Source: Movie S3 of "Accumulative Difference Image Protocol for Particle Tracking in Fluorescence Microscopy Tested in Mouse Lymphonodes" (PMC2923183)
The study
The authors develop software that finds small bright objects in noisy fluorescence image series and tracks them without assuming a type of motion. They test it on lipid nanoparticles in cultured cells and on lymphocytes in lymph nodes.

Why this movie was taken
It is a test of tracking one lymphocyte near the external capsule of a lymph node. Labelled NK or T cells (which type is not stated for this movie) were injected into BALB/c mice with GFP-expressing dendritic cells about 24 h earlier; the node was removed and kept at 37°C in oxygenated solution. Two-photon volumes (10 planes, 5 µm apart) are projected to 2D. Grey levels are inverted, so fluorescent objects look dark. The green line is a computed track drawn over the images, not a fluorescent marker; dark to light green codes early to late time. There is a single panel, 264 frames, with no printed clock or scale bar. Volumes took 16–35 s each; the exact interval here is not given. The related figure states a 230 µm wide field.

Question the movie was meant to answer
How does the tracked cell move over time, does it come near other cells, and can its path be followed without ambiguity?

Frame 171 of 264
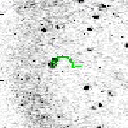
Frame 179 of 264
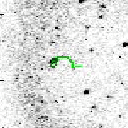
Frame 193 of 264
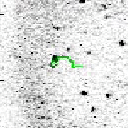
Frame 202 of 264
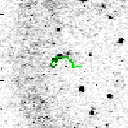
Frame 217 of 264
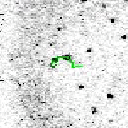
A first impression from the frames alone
Several separate cells dim in the same window and some recover together. The notes explain each fading as one cell changing depth. Together, the frames show clustering. The slow far-side cell is grey by 171–188 and dark again by 210. Both passing cells weaken across 179–195, and one is bright again by 202–210. The close-pair cell is bright at 173 and lost by about 180. The notes place the tracked cell's near-disappearance at 182–186. The far-edge cell and a bright lower-tissue cell stay dark, so general bleaching or laser loss does not fit. A shared axial shift or tilt of the node, moving cells near one limit of the 50 µm stack, is a simpler inference than many independent depth excursions. It would mean that the tracked cell's weak link comes partly from tissue motion, not crawling.

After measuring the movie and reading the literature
Cells fade together; tissue shift not shown
In a lymph-node movie, 5 of 13 measurable immune cells faded within about ten volumes while 3 brightened and 5 held steady, a cluster that chance can produce, so independent movement in and out of the imaged depth explains it better than a shift of the whole tissue.

What cannot be tested comes first: the movie is a 2D sum of ten planes, so depth is lost. The decisive test, following depth in the original stacks, could not be run. That changing depth causes the fading is inferred.

What is seen: lymphocytes really do fade. Between frames 160-170 and 180-187, 5 of 13 measurable cells in the field lose over 40% of their contrast. One passing cell and the mobile cell of the close pair fall below half at 181 and 179 and do not return; the far-side cell falls from 123 to 30 at frame 185 and recovers; the second passing cell reaches its minimum later, at 197. The tracked cell's surroundings reach the empty-field level at 181-185 and are bright by 201.

The first reader's clustering is therefore visible: this is the largest count in this field, where 0-2 cells is usual. But 3 of the 13 cells brighten and 5 hold steady. The close-pair partner brightens while its mate, about 25 µm away, vanishes. Clustering of the 21 onsets in the field is not significant (scan p = 0.17-0.64).

Movies S8, S12 and S13 are overlapping crops of the same recording, not replicates. Across a mosaic of S3, S8 and S13, 75 tracks give 62 onsets; 11 fall in frames 171-210, against 4-14 elsewhere, and the 12-frame peak has p = 0.33-0.55. Outside the S3 field only 3 of 16 cells dim. The dip in total signal has p = 0.36.

Evidence against my reading: three onsets fall within four frames; one fixed capsule spot weakens near frame 190; and the capsule corner in S8 shifts sideways by about 1.5 pixels between about 177 and 209. That shift mostly follows the onsets, equally large ones occur at 33-57 and 65-89, and the capsule in S3 shows none of unusual size. Capsule brightness changes by about 2%. My scan also misses most dips shared by few cells: 12% found when a fifth of the cells share one, 84% when half do. A small local tilt is thus unlikely, not excluded.

The authors already attribute gaps in the S3 and S13 tracks to the target probably leaving the observation planes, and their Fig. 4 table jumps from 180 to 195. Truncation by shallow depth and bias by drift are established for lymph-node imaging (PMC4334969). What remains is one ordinary, chance-compatible cluster and a weak link in one track, without evidence that tissue motion caused it.

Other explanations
(1) Shared axial shift or local tilt (about 18%). For: the S3 cluster (5 of 13), three near-coincident onsets plus the tracked cell's gap, brightening cells could be entering at the opposite depth limit, and tissue does move sideways in the S8 corner. Against: that movement is mostly after the onsets and overlaps the recoveries; 24-frame steps as large occur at 33-57 and 65-89 (1.8 and 1.9 px against 1.6 at 177-201); in the S3 capsule band the steps are 0.4-0.8 px, not exceptional (largest 1.1 px at 97); 8 of 13 cells do not dim; recoveries are 12 frames apart and two cells never return; nearby pairs covary no more than distant ones (0.028 in 108 pairs, 0.040 in 590). The decisive test, depth and brightness in the original 10-plane stacks, cannot be run. (2) Laser or detector dip, or bleaching (under 3%): diffuse signal changes by about 2% and 5 of 13 cells stay steady; the only clear global loss is the near-black frame 264. (3) Display or overlay artefact (about 5%): possible only for the tracked cell; the others are clear of the line. (4) Real shared change of label or cell loss (under 4%): no evidence.

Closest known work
PMC2923183 (source, opened): same cell, same gap, explained as exit from the imaged planes; it does not compare cells or test tissue motion. PMC4334969 (opened in passages) is the nearest other paper: shallow z-depth makes cells leave two-photon lymph-node volumes within minutes, and global drift can bias tracks and may be corrected with auto-fluorescent particles; same phenomenon, different data, no synchronous fading in the passages read. PMC8700135 (opened in passages): cells leaving the observation window bias migration measures. PMC4431811 and PMC6049032: seen in search, not opened. Left as new: only the count of cells fading together in this recording, with no demonstrated cause.

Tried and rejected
Global laser dip; excess synchrony in 16 long cells; onset and recovery clustering, 4 thresholds by 4 windows in the mosaic and 4 windows in S3 alone, none significant; local covariance of nearby pairs. My first statement that tissue drift has no step in the window was too strong: a finer registration shows one in the S8 corner. Reading through the overlay failed, as most overlay pixels carry almost no image signal. Automatic following of the (105,98) cell jumped to its neighbour, so its forced trace in a check was discarded and the linked track in a check used; the neighbour's early values are doubtful for the same reason.

